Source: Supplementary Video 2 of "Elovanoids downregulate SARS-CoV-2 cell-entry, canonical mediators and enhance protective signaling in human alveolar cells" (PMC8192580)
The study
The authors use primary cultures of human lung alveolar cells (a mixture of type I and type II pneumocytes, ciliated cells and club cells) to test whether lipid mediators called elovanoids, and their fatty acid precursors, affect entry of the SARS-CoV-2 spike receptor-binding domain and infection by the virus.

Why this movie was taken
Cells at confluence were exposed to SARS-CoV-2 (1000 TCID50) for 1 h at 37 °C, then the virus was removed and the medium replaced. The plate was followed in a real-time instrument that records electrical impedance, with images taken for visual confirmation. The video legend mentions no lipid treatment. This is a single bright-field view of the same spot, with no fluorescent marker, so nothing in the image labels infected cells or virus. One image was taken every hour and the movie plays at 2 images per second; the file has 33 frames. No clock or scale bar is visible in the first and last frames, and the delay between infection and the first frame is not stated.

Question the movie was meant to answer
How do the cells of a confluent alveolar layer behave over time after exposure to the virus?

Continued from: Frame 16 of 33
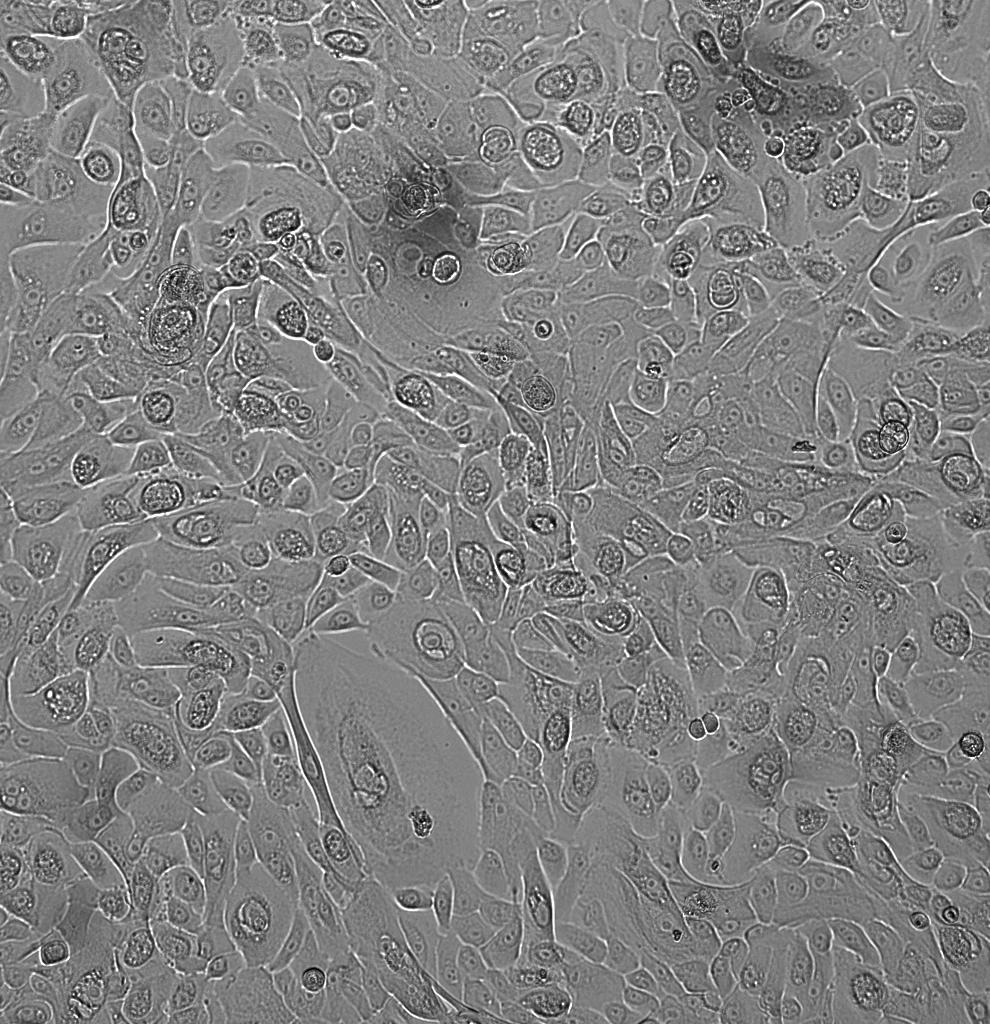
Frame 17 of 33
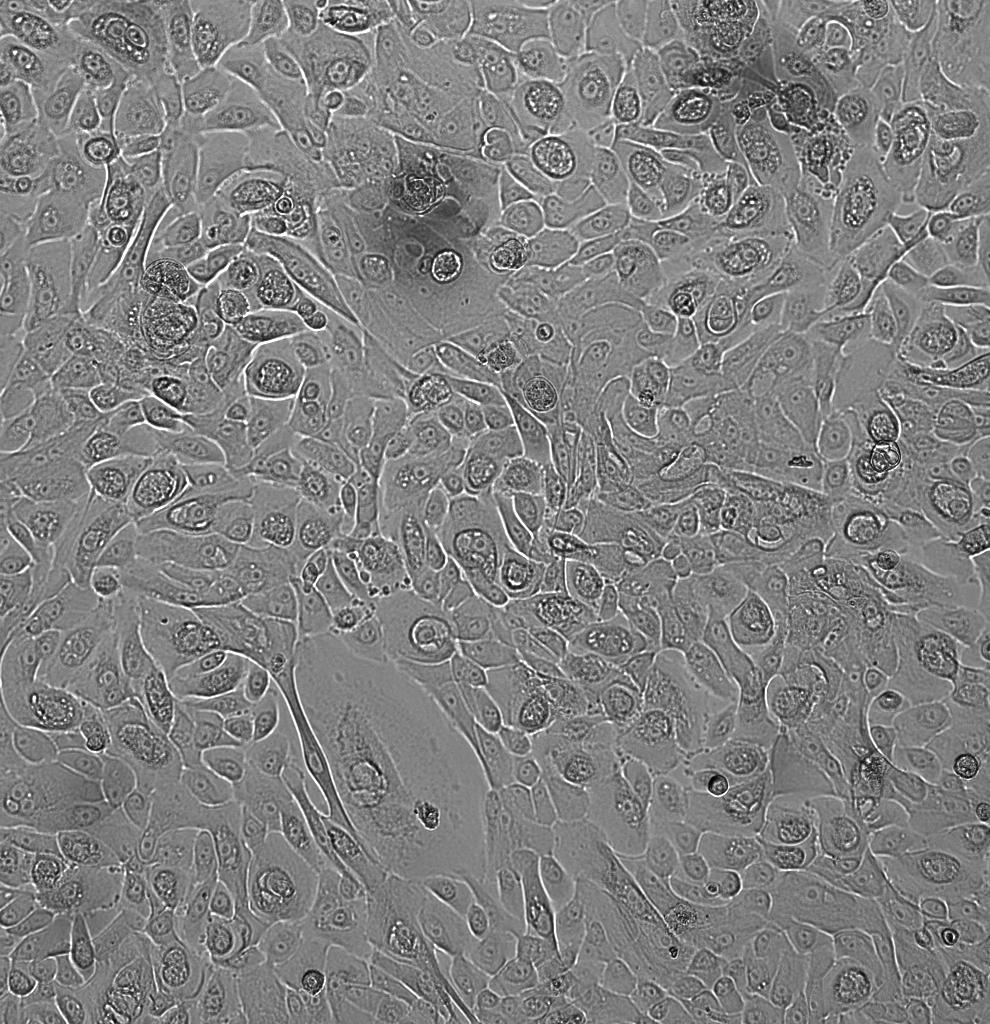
Small cells keep covering the sheet by moving and changing shape. In the close-up, the granular cell with the ragged lower edge now has a smooth polygonal border, so it has probably reattached to its neighbours, and small cells and a broad spindle occupy much of the pale wedge beneath the arch. The granular cap and oval body remain pressed together, neither cleared nor respread.

Death remains possible at two sites. Above the giant cell, near the lumpy body of an hour ago, there is now a dark lumpy body and a nearby granular cell fringed with tiny spheres, compatible with blebbing and fragmentation. Beside the upper-right shaded patch, dark material draws into a compact body with radiating strands, perhaps a dying cell retracting on its remaining attachments.

Right of the giant cell, the equal pair is no longer identifiable, and a single smooth, bright-rimmed sphere lies in that neighbourhood. It is probably another cell rounding up, for mitosis or death, and neither proves nor rules out the earlier division. Angular, featureless areas farther right could be thin spread cells or small gaps. Infection remains unidentifiable.

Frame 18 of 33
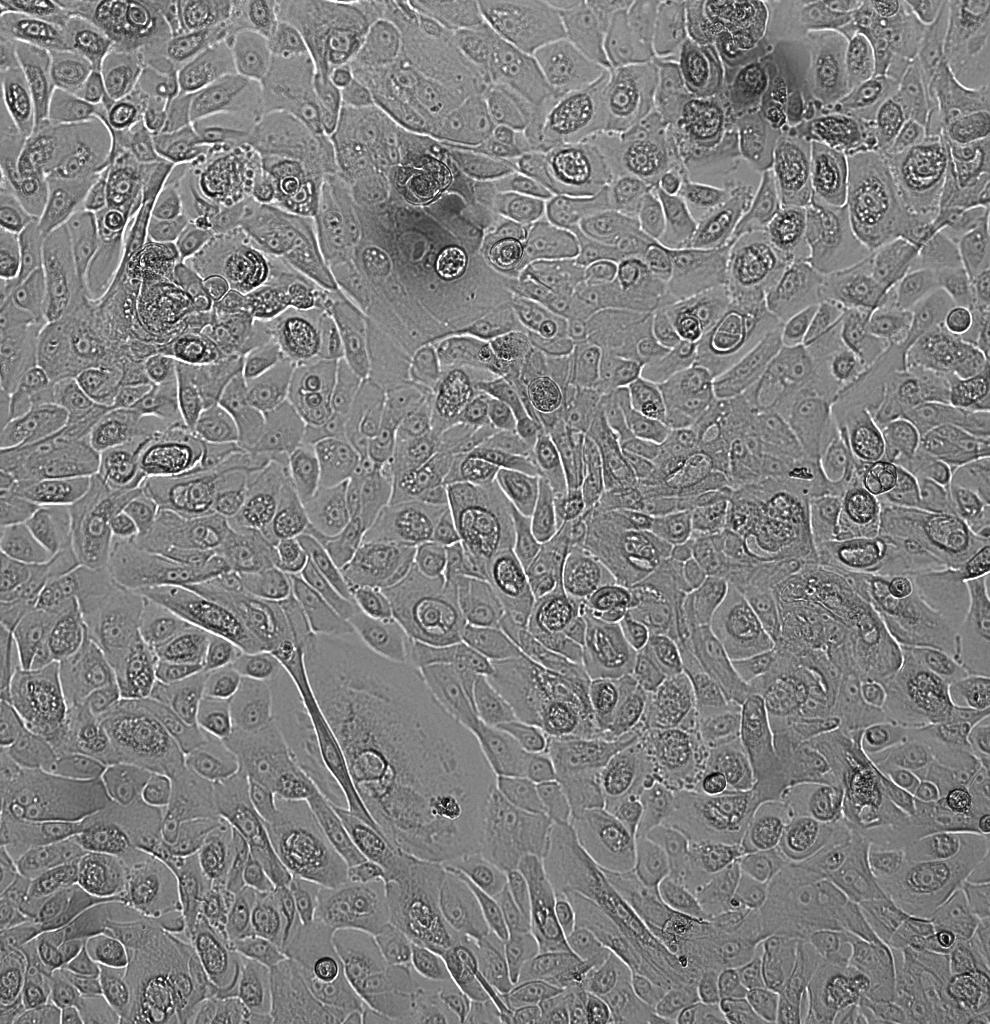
Individual cells round up and bleb while the sheet keeps changing around them. At the top of the arch, an elongated granular cell is replaced within the hour by a round one ringed with small spheres. That fits contraction leaving retraction beads or squeezing out membrane blebs; early apoptosis is possible too. Other fringed granular cells appear right of the giant cell.

A fringe alone does not prove death. Above the giant cell, last hour's fringed cell now appears smooth-edged and polygonal, and the dark lumpy body beside it is gone, so my reading of fragmentation there is weakened. Beside the upper-right shaded patch, the radiating strands have gone and intact-looking oval cells occupy the area, perhaps after detachment or clearance of remains. Below that patch, a smooth, featureless lens now lies between contracted cells, either a small gap or a very thin margin.

Below the arch, a broad cell now fills much of the wedge, with a dark crescent beside its nucleus, possibly a vacuole or engulfed material. The granular pair deforms but stays. The rounded sphere right of the giant cell keeps its smooth bright rim, so mitosis remains as likely as death there. Infection remains unidentifiable.

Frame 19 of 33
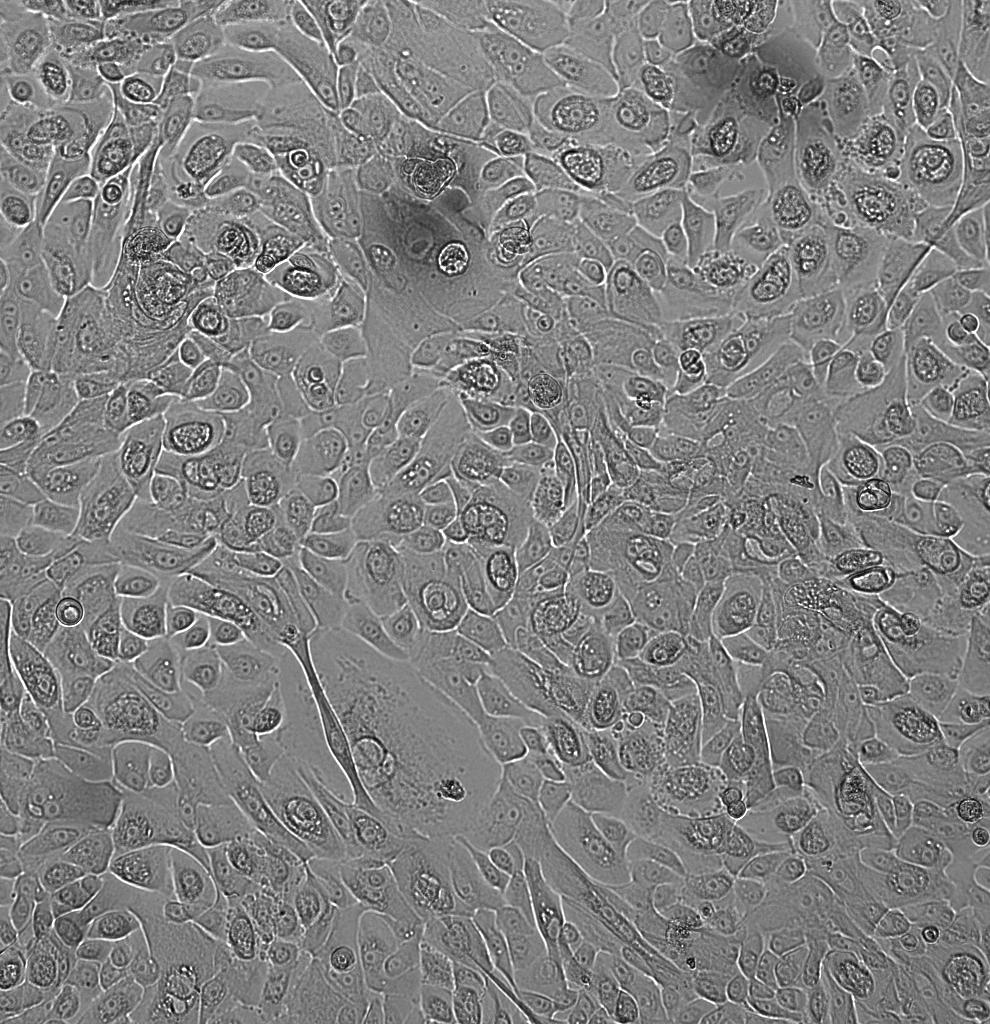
Blebbing is proving reversible in this epithelium, so my mention of early apoptosis at the top of the arch now looks doubtful. The round, sphere-fringed cell there is replaced within an hour by a smooth oval granular body inside a broad, clear margin, most simply the same cell respread, though a neighbour could have moved in. Cells probably pull in their edges, leaving blebs or retraction beads, then spread again as actomyosin tension eases. Other granular cells now carry such fringes below the upper-right shaded patch, and one right of the giant cell is completely ringed, so this is scattered behaviour rather than an advancing front.

Beside that ringed cell, the smooth sphere that had stayed rounded for two images has become two equal, touching spheres. Cytokinesis explains this best, with the preceding hours of rounding as mitosis, though the daughters have yet to flatten. In the close-up, the granular pair remains while neighbours shift around it. The smooth lens below the shaded patch is still uncovered or very thinly covered; elsewhere the sheet stays closed and the giant cell spread, with infection still unidentifiable.

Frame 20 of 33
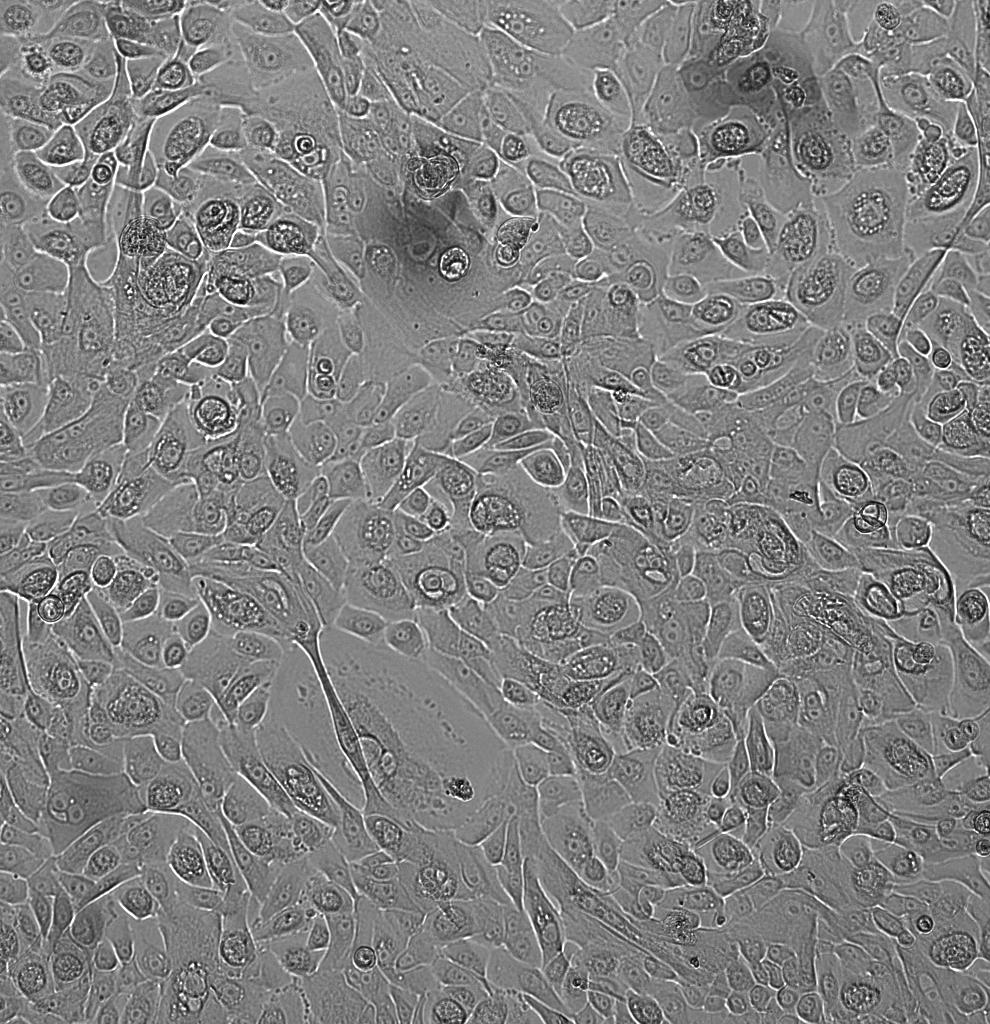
Granular cells are cycling between spread and contracted states, with neighbours in opposite phases. Below the upper-right shaded patch, a cell ringed with beads an hour ago is now probably the broad, smooth-edged polygon in its place. The ringed cell right of the giant cell has lost most of its ring, though beads still lie below it. Both support reversible retraction over early apoptosis. Beside it, the two touching spheres have given way to small, more flattened cells with clear borders, as expected of daughters respreading after division.

In the close-up, the cell at the top of the arch draws its broad margin back into a compact, bright-edged body. Lower down, a smooth oval cell is probably the one that has rounded up with a ragged rim; mitosis, contraction and early death all remain possible there.

The granular cap is rounder and more distinct from the oval body, perhaps loosening from the sheet. Below the shaded patch, the smooth lens has become an irregular featureless area edged by beads, so contraction may have left a small gap there. Losses of cover stay local, and infection remains unidentifiable.

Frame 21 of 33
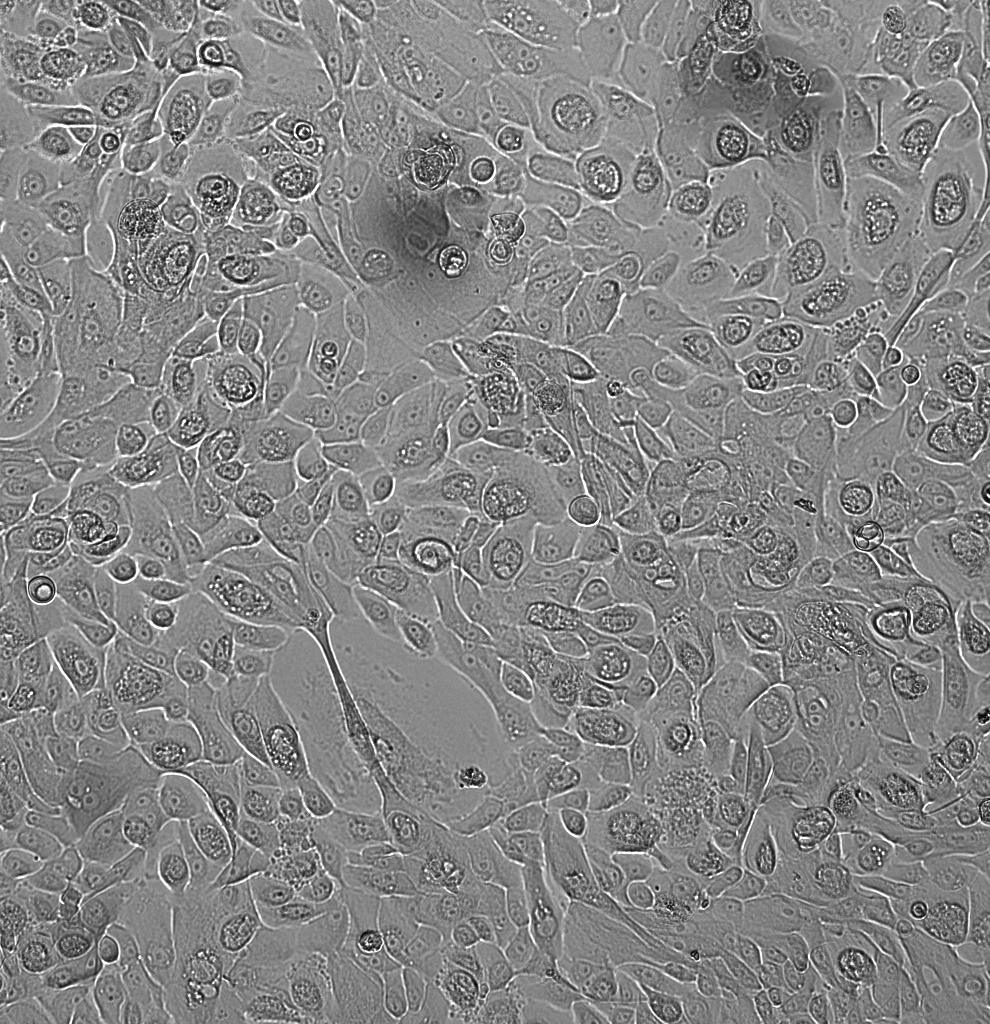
The granular cells are still alternating between contraction and spreading, and spreading now closes a suspected gap. Below the upper-right shaded patch, the smooth area that lay open for about three images is occupied by a granular cell with a broad, thin margin, and other beaded cells there give way to smooth-edged ones. In the close-up, the cell below the arch that had rounded up with a ragged rim is broad again within the hour, its single granular body lying in a thin margin edged with beads. With no paired daughters in its place, reversible retraction now fits better than the mitosis or early death I left open.

Elsewhere, several granular cells to the lower right of the giant cell and below it become fringed. Right of the giant cell, where the ringed cell lay, there is now a loose field of small spheres, too extensive for a simple fringe, so vesiculation or breakup is possible there. A few smooth round cells also appear, perhaps entering mitosis.

The granular cap and its oval partner persist. Beside them a clear lens narrows, either a thin cell or a small gap closing. The giant cell's granular body now ends at an oblique edge with a smooth, clear area beyond, so its margin may be thinning or withdrawing on that side. Infection remains unidentifiable.

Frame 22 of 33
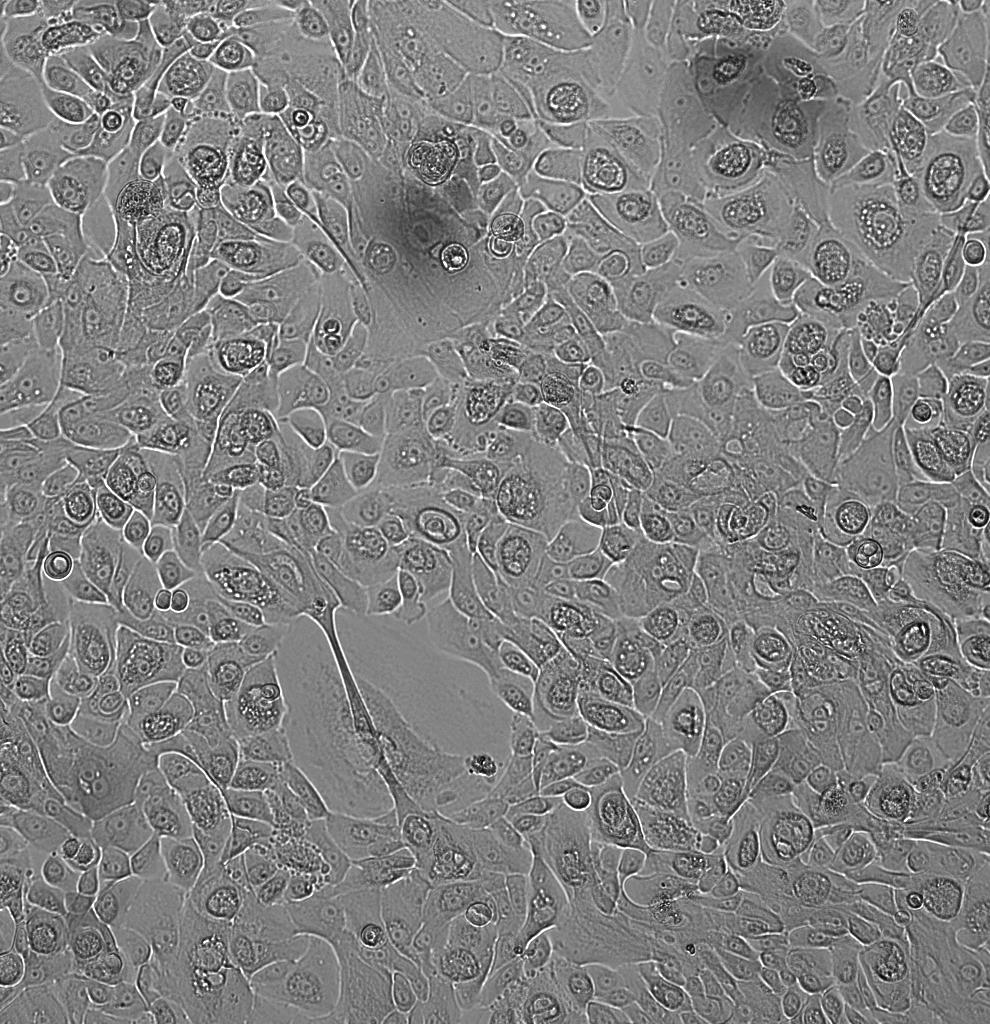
Two divisions are probably caught in progress, while the giant cell pulls in on one side. Left of the giant cell, two equal, touching, bright-rimmed cells appear, fitting cytokinesis better than fragmentation. Below the giant cell, a smooth round cell carries a straight pale band across its middle, probably a metaphase plate or an early cleavage plane. The giant cell's granular cytoplasm now ends at a sharp, bright oblique edge, with a smooth, featureless area between it and the neighbours and the dark body at its corner. Its margin has probably retracted there and exposed substrate, although a very thin lamella would look the same.

The granular cells keep cycling. In the close-up, the cell below the arch loses its beaded margin and draws into a compact, sharp-edged oval, while the one at the top keeps its broad margin, with beads along the outer edge that could be retraction remnants or blebs. Right of the giant cell, broad granular cells replace the field of small spheres, so my suggestion of breakup there is weakened. Another cell below the upper-right shaded patch is now a cluster of larger spheres, where either blebbing or death is possible.

A slender cell pulls into a taut process toward the pale wedge, probably under tension. The granular cap and oval remain. Most of the sheet stays attached, with infection unidentifiable.

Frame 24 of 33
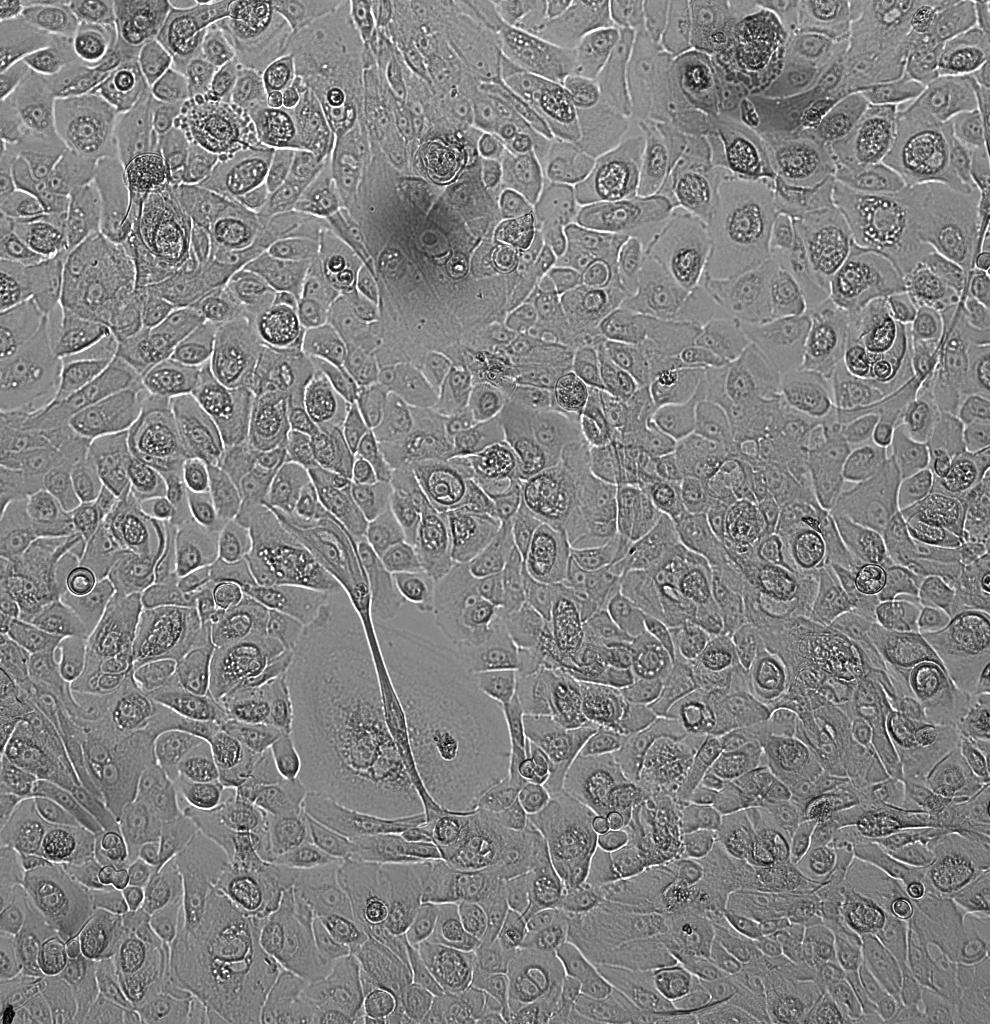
The giant cell is probably resealing part of the sheet. Within an hour its oblique edge gives way to a broad disc filling the smooth area beside it, with granules spread evenly around its nucleus. Actin-driven spreading would explain this. The area may have been bare substrate or only a very thin margin; the two cannot be told apart here. The dark body, now well inside the disc, moves toward the nucleus in the second hour, as would debris carried by rearward actin flow or engulfed. The cell drawn taut across it stays unbroken.

Division is now well supported. The round cell with the pale band becomes two equal spheres within an hour, and an hour later two small, flatter cells with nuclei lie in their place. The pair left of the giant cell flattens into two small cells sharing a straight border, and another smooth round cell right of it also becomes two equal spheres.

Contraction keeps cycling elsewhere. A compact granular cell at the top of the close-up becomes strongly beaded, another lower down rounds up, and the large-sphere cluster below the upper-right shaded patch gives way to a broader granular cell, favouring reversible blebbing. The granular cap hangs on thin strands, perhaps detaching. Infection remains unidentifiable.

